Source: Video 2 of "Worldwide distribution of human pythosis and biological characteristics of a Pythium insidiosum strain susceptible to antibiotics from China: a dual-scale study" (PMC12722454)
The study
The authors isolated strain GZ2020 of the oomycete Pythium insidiosum from a patient with a skin infection in Guangzhou. They identified it, examined its growth forms by light and electron microscopy, modified a method for inducing zoospores, and tested drugs in vitro and in infected mice.

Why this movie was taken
It is part of the basic description of the living organism. It appears to be a single-panel light-microscope view of unstained hyphae; the green tint is the image background, not a stated fluorescent marker. No drug treatment is mentioned. The medium and whether the sample had been put in zoospore induction solution are not stated for this movie. There is no printed clock or scale bar; frame interval, playback speed and magnification are not given. Many of the frames are repeats.

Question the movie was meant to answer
What, if anything, changes or moves in and around the living hyphae during the recording?

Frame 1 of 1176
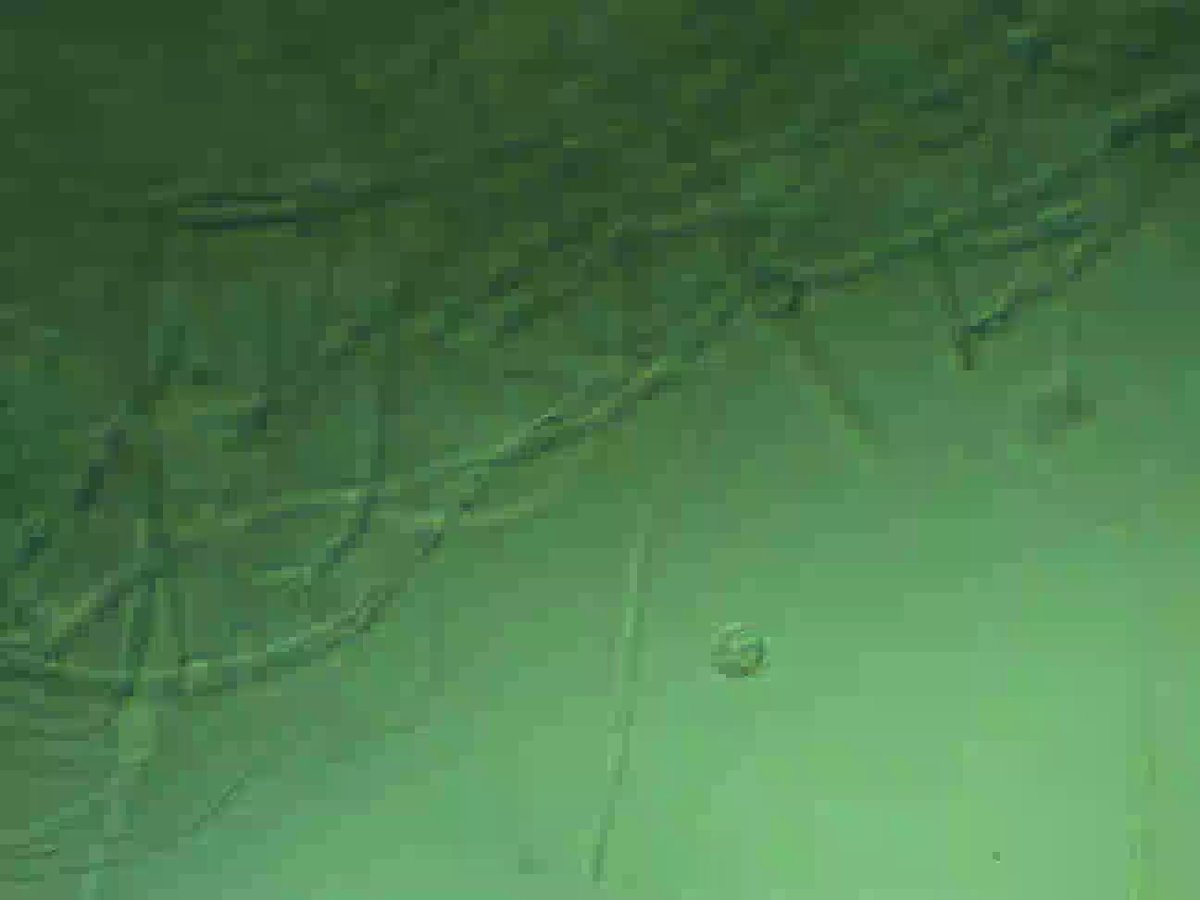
The mat of Pythium insidiosum in view is a filamentous oomycete, a relative of diatoms and brown algae rather than a true fungus. Its hyphae are known from other work to be sparsely septate tubes with a cellulose and β-glucan wall, in which cytoplasm streams and carries wall-building vesicles to growing tips. In wet, nutrient-poor conditions, such hyphae can push cytoplasm through a discharge tube into a thin vesicle, where it is cleaved into biflagellate zoospores. These swim, settle, shed their flagella and round up as walled cysts that can germinate on a host. The recording asks whether any of this activity, in or around the hyphae, can be seen live.

At the start, the colony is a dense vegetative network: hyphae overlap and appear to branch along the mat's edge, and a few reach into open fluid, where they could explore or feed. Contrast comes only from refraction, so cytoplasm and septa are not resolved. One rounded, granular body lies free of the mat. It could be an encysted zoospore, a discharge vesicle or an unrelated cell, and a single frame cannot decide between them. No sporangium is identifiable, and whether anything is moving must await later frames.

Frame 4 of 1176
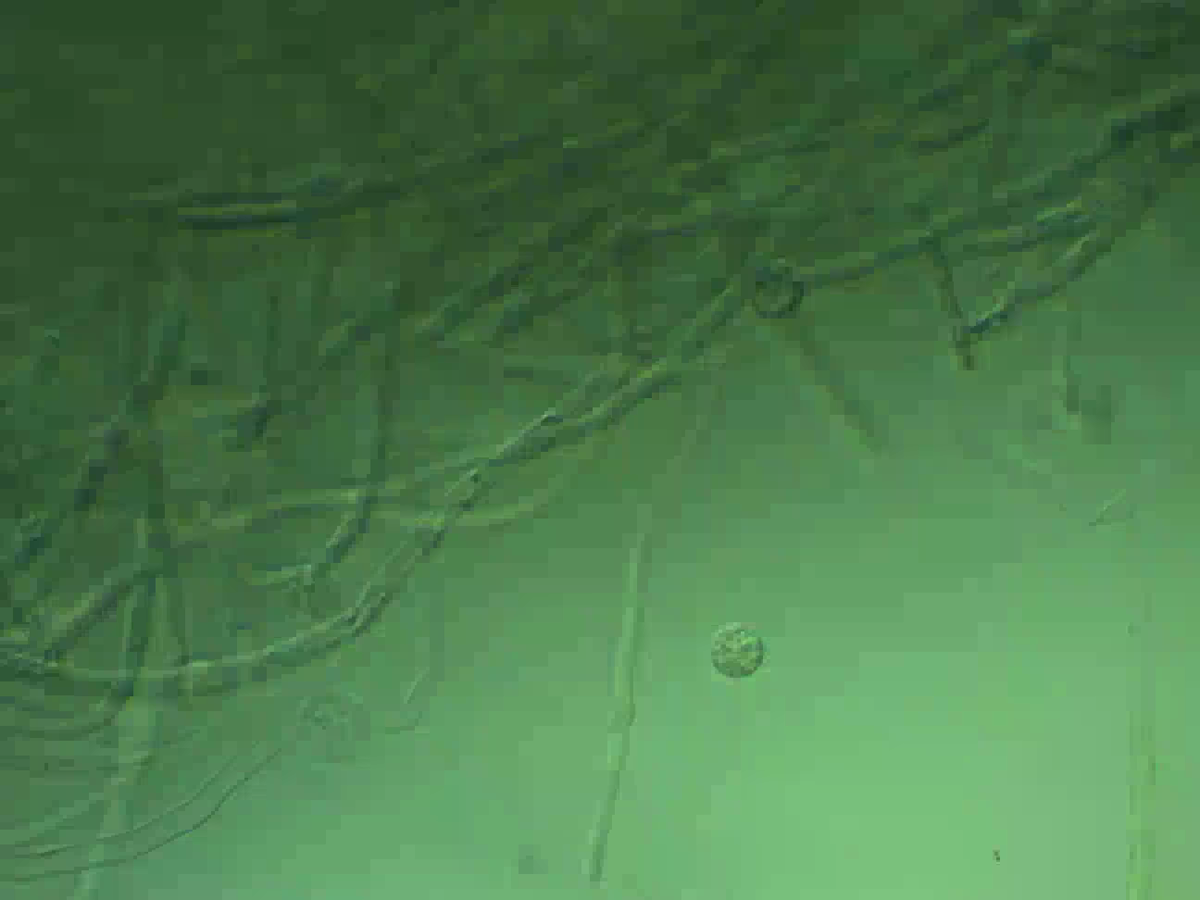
The colony shows no growth or movement over these three frames, an interval far too short for tip extension to be expected. The extra detail comes from the video sharpening after its first frame, so the newly visible thin filaments and the small pointed object near the right-hand hyphae cannot be counted as arrivals.

The free body has stayed in place, and its smooth round outline and granular contents now read as a single intact cell. It is roughly twice as wide as a nearby hypha, which suits an encysted zoospore: known cysts have shed their flagella, carry a wall and hold reserves for germination. No germ tube is visible, and an unrelated cell remains possible. A second ring-like body sits against the mat's edge; it could be another cyst, a hyphal swelling or a hypha seen end-on. A discharge vesicle seems less likely for the free cell, since it has no visible tube or separate zoospores inside.

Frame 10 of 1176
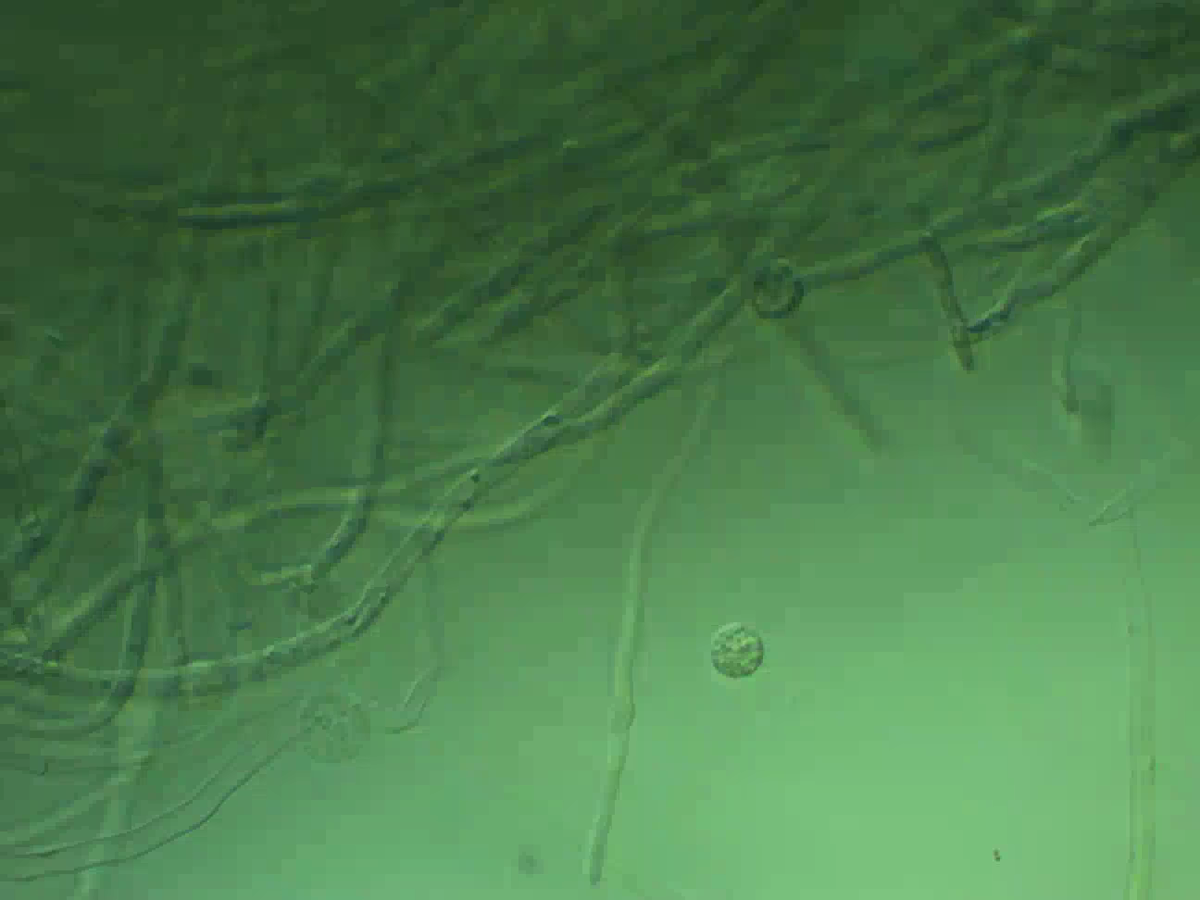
The colony is still not visibly growing: the hyphal tips and the free granular cell hold their positions, as expected over so short an interval. Fine structure keeps emerging as the video compression settles, so none of it is new growth.

A blurred, dark body about as wide as the free cell lies against the short hyphal tip on the right. It has been there since the first frame and could be a cell out of focus, perhaps a swimmer, but it has not clearly moved yet.

The small pointed object noted earlier now looks like part of a thin, bent or crossing filament beside the right-hand hypha. Dark granules are now resolved inside the main hypha along the mat's edge. They are probably organelles or storage bodies in the cytoplasm, but no streaming can be followed yet.

The most informative structure is a pale, rounded, granular body below the mat, where a slender filament appears to end. This could be a vesicle at the tip of a discharge tube, the place where *Pythium* is known to cleave its zoospores. An out-of-focus cyst lying across a hypha would look similar. Movement inside it, or release of swimming cells, would favour a vesicle; neither is visible so far.

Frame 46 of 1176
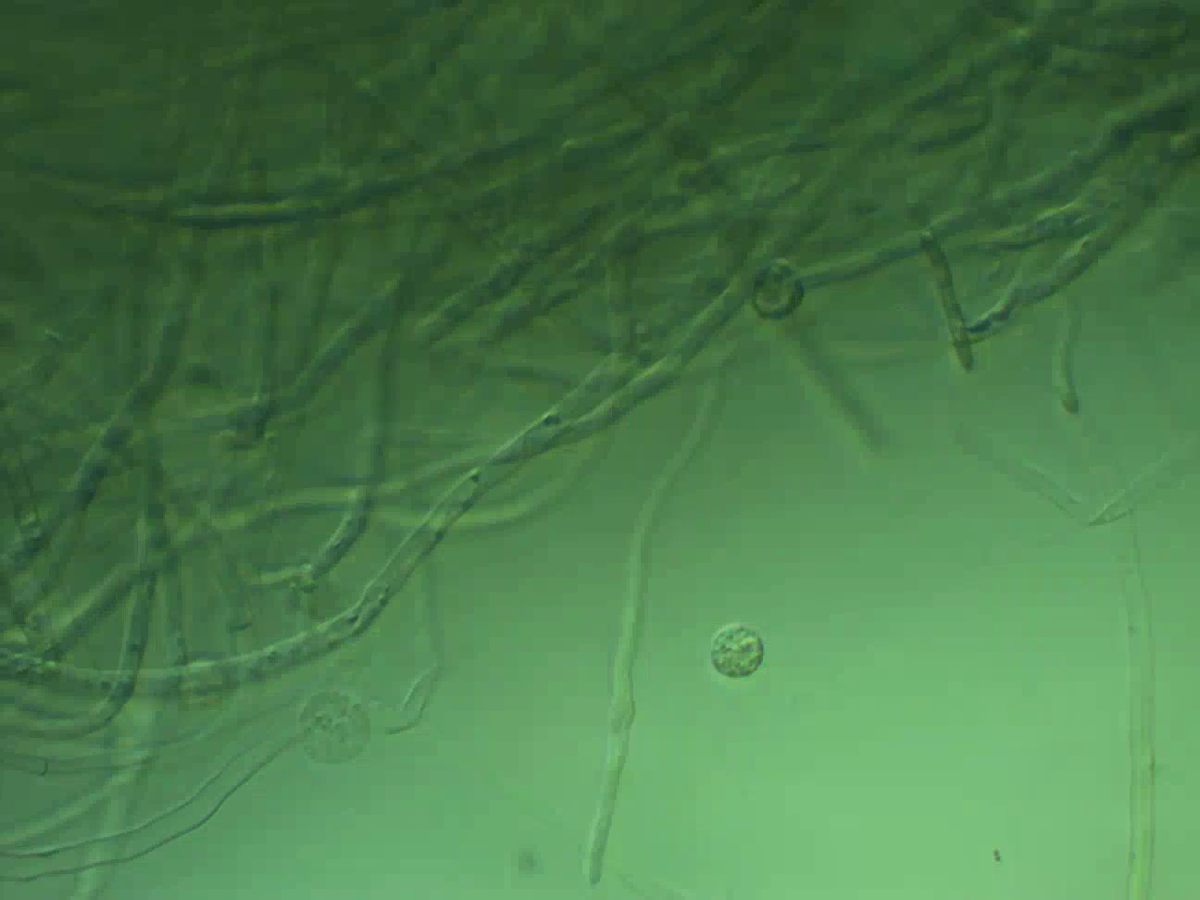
A motile cell is probably swimming past the colony, the first sign of activity in this movie. The blurred body beside the short hyphal tip, about as wide as the free round cell, draws out into a curved trace, reappears near the edge of view and is soon gone from there. Other blurred bodies then show along that edge, and fainter ones change place among the hyphae inside the mat, so more than one cell is probably active.

The hyphae, free cell and suspended speck all hold still, so bulk flow is unlikely and self-propulsion fits better. A biflagellate zoospore is the natural candidate, although flagella are unresolved, the bodies are out of focus, and another swimming microbe is possible. If these are zoospores, the culture has already released spores, making the stationary free cell more plausible as a cyst.

The two prominent granules in the main hypha have not visibly shifted, so streaming is not carrying them. The pale granular body below the mat is clearer but shows no churning or release.

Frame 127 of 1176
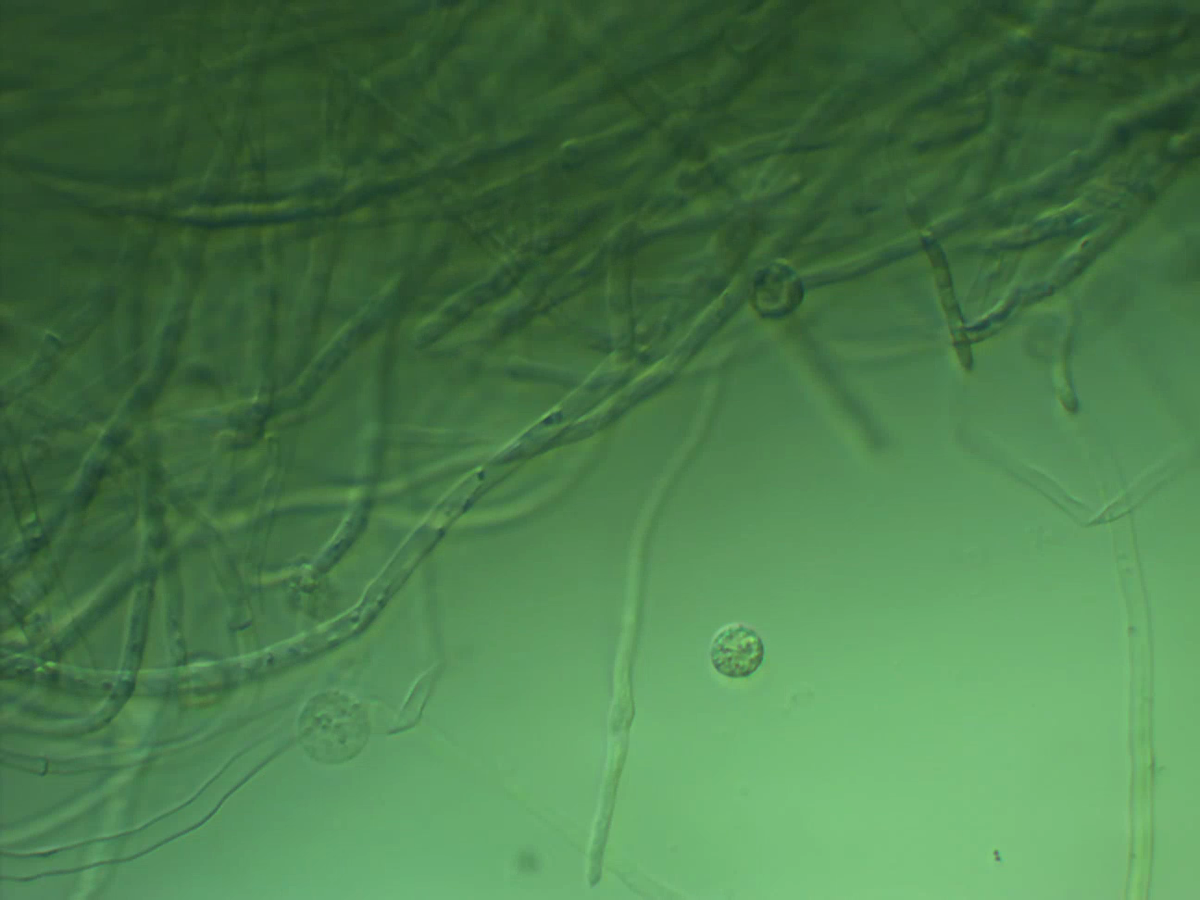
Motile cells are still active, both inside the mat and around its edge. Blurred bodies keep shifting among the mat's hyphae through most of this stretch, so it is only the open fluid that is quiet. Then a round body shows at the edge of view beside the bent filament, a curved trace follows nearer the short hypha, and by the current frame a round body lies next to that hypha. This is probably one cell curving in toward the mat, since the trace lies between the two positions, although a second body shows farther out at the same time.

The mat, free cell and small speck stay fixed, so self-propulsion is again favoured over bulk flow. Zoospores remain the best candidate. Known zoospores swim by two flagella and often gather at surfaces or chemical cues, but neither flagella nor attraction to this tip can be shown here.

The hyphal tips have not visibly extended. The lower prominent granule in the main hypha may have crept a fraction of a hypha's width along the tube, too little to call transport. The pale body below the mat now has a rounder, sharper outline with scattered granules, but no separate spores or release, so a vesicle remains only a possibility.

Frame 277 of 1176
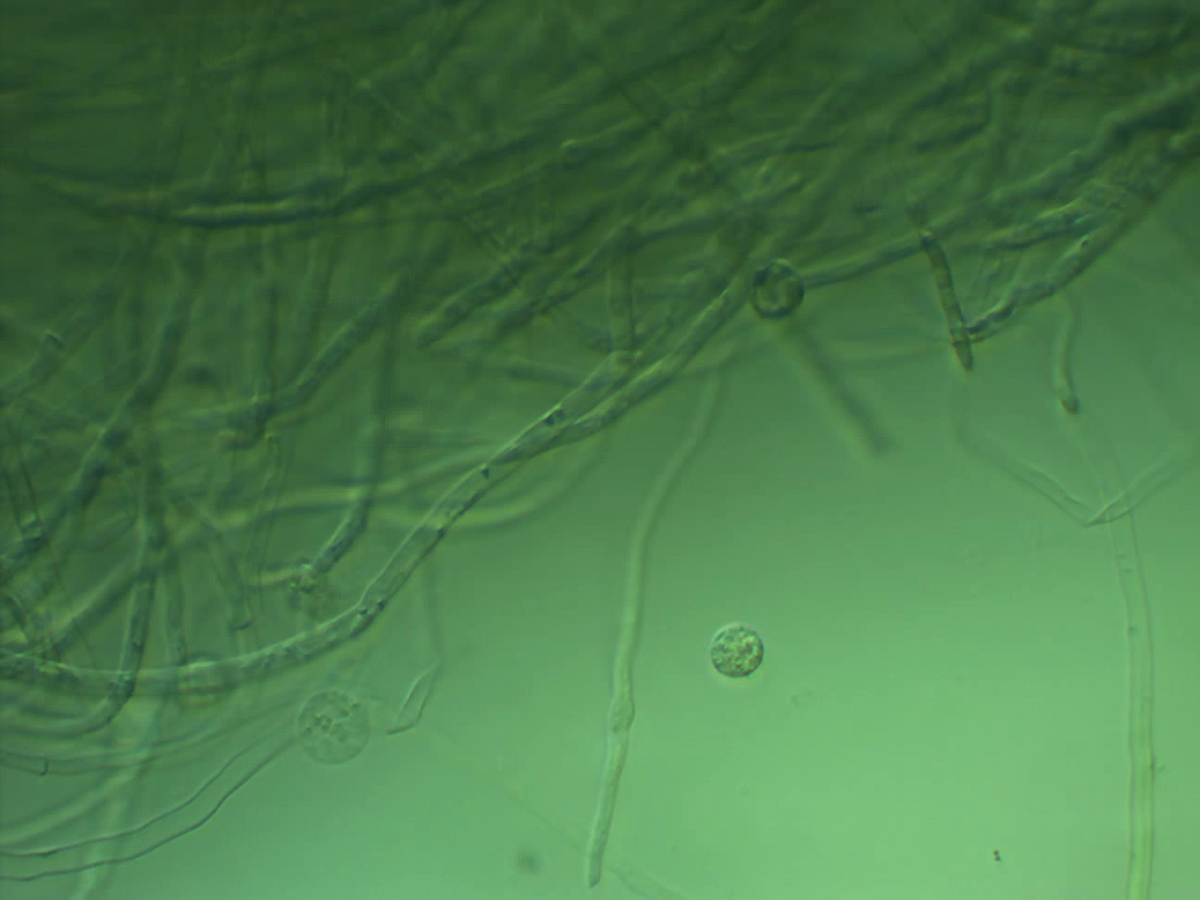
The motile cell swims away from the short hypha almost at once, so it did not settle there: a trace leads back outward, and a round body then holds briefly at the edge of view beside the right-hand hypha before it disappears. A second visitor, or the same cell returning, later passes close to the base of the short hypha and leaves again. Known zoospores alternate straight runs with quick turns (PMC11554144), which fits these repeated approaches.

Inside the mat, at least one other blurred cell moves among the hyphae for much of the interval, hovering and shifting by a body length or so. The network is therefore being explored from within as well as from the open fluid.

The hyphae stay in place without visible tip extension. Inside the main hypha, the lower prominent granule has moved about a quarter of a hypha's width along the tube while its neighbour stayed put. Local jostling or slow transport could do that.

The free cell keeps its round outline and has not germinated, although its granules look somewhat rearranged. The pale body has neither released cells nor visibly cleaved, so the case for a discharge vesicle has not strengthened.

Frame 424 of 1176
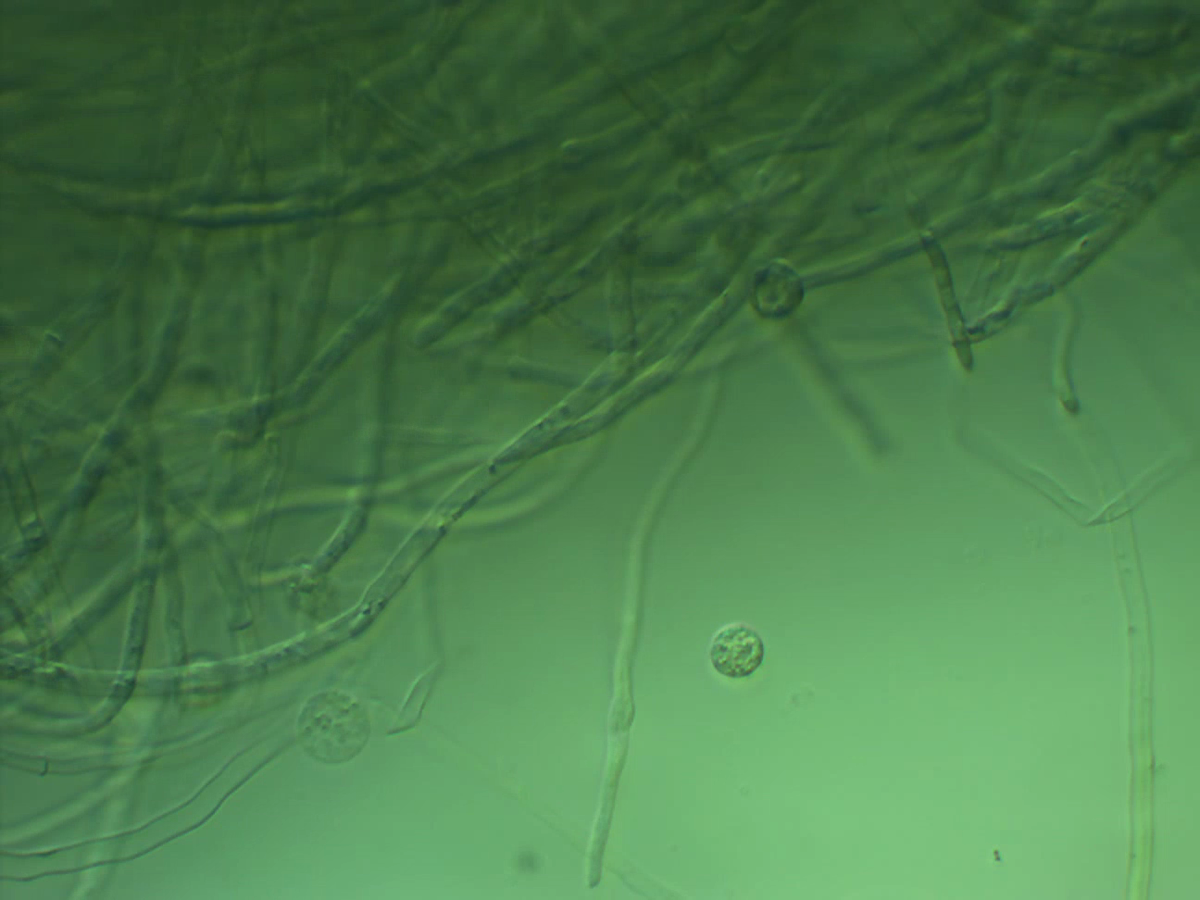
At least one cell is swimming inside the mat, just behind the main hypha. A dark round body appears there, draws out into traces, then lingers among the lower hyphae, changing its outline as if turning on the spot, and finally runs back toward the main hypha. A second body briefly shows at the mat's far edge. The open fluid stays almost empty, so the swimmers are more active among the hyphae than outside them.

Cytoplasm inside the main hypha is being slowly rearranged while its wall stays put. The lower prominent granule creeps toward its upper neighbours, and that dark pair separates: one member moves back toward the lower granule while the other moves farther on. Granules moving in opposite directions within one stretch of tube do not fit a single bulk stream. In another oomycete, nuclei are likewise known to move with or against the cytoplasmic flow (PMC6775453), so local, independent transport is plausible, though these granules are unidentified.

The granules in the free cell and in the pale body are arranged somewhat differently too, while both outlines hold. That suits living contents, though Brownian motion could do the same. The free cell has no germ tube, the pale body no separated spores, and no hyphal tip has measurably extended.

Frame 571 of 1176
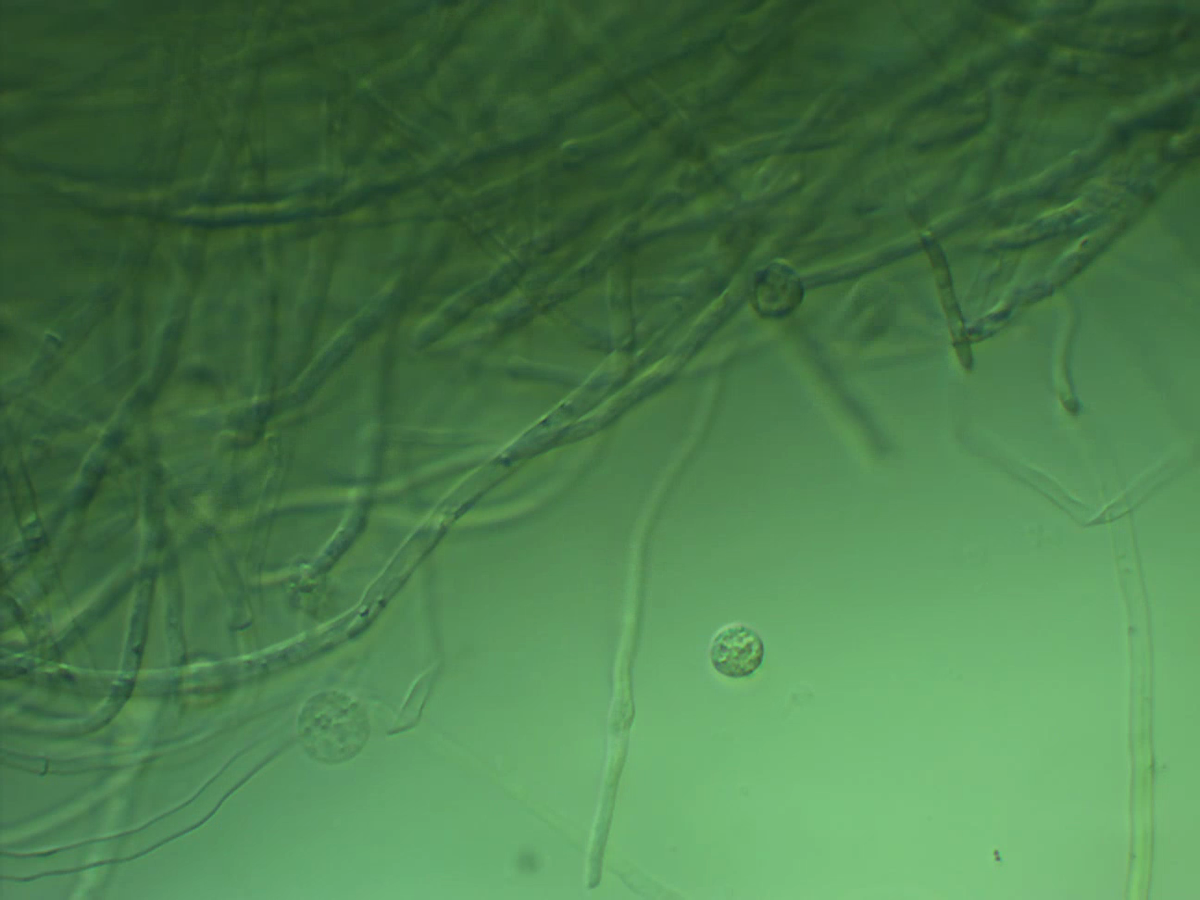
Swimming spreads from the mat into the open fluid, where motile cells now pass almost continuously and at least three are active at once, counting one still among the hyphae. A cell first crosses below the short hyphal tip as a streak about four cell widths long, arcs past the hanging hypha and turns near the main one. Others follow, so that two bodies lie in the fluid together. By the current frame, a round body lies along the mat's edge near the ring-like body. Cells moving on separate paths among fixed hyphae still fit zoospores best. Deep in the mat, a blurred round body has arrived and stays put to the end of this stretch, perhaps a cell that has stopped.

Inside the main hypha, the lower dark granule advances about two-thirds of a hypha's width along the tube. A fainter speck leaves the neighbourhood of the upper granule and travels on ahead, while particles lower in the tube slip the other way. Sustained but unequal, oppositely directed movement favours separate transport of individual granules over a common flow, though the driving force is unknown.

The free cell has not germinated, the pale body shows no release, and the tips have not measurably extended.

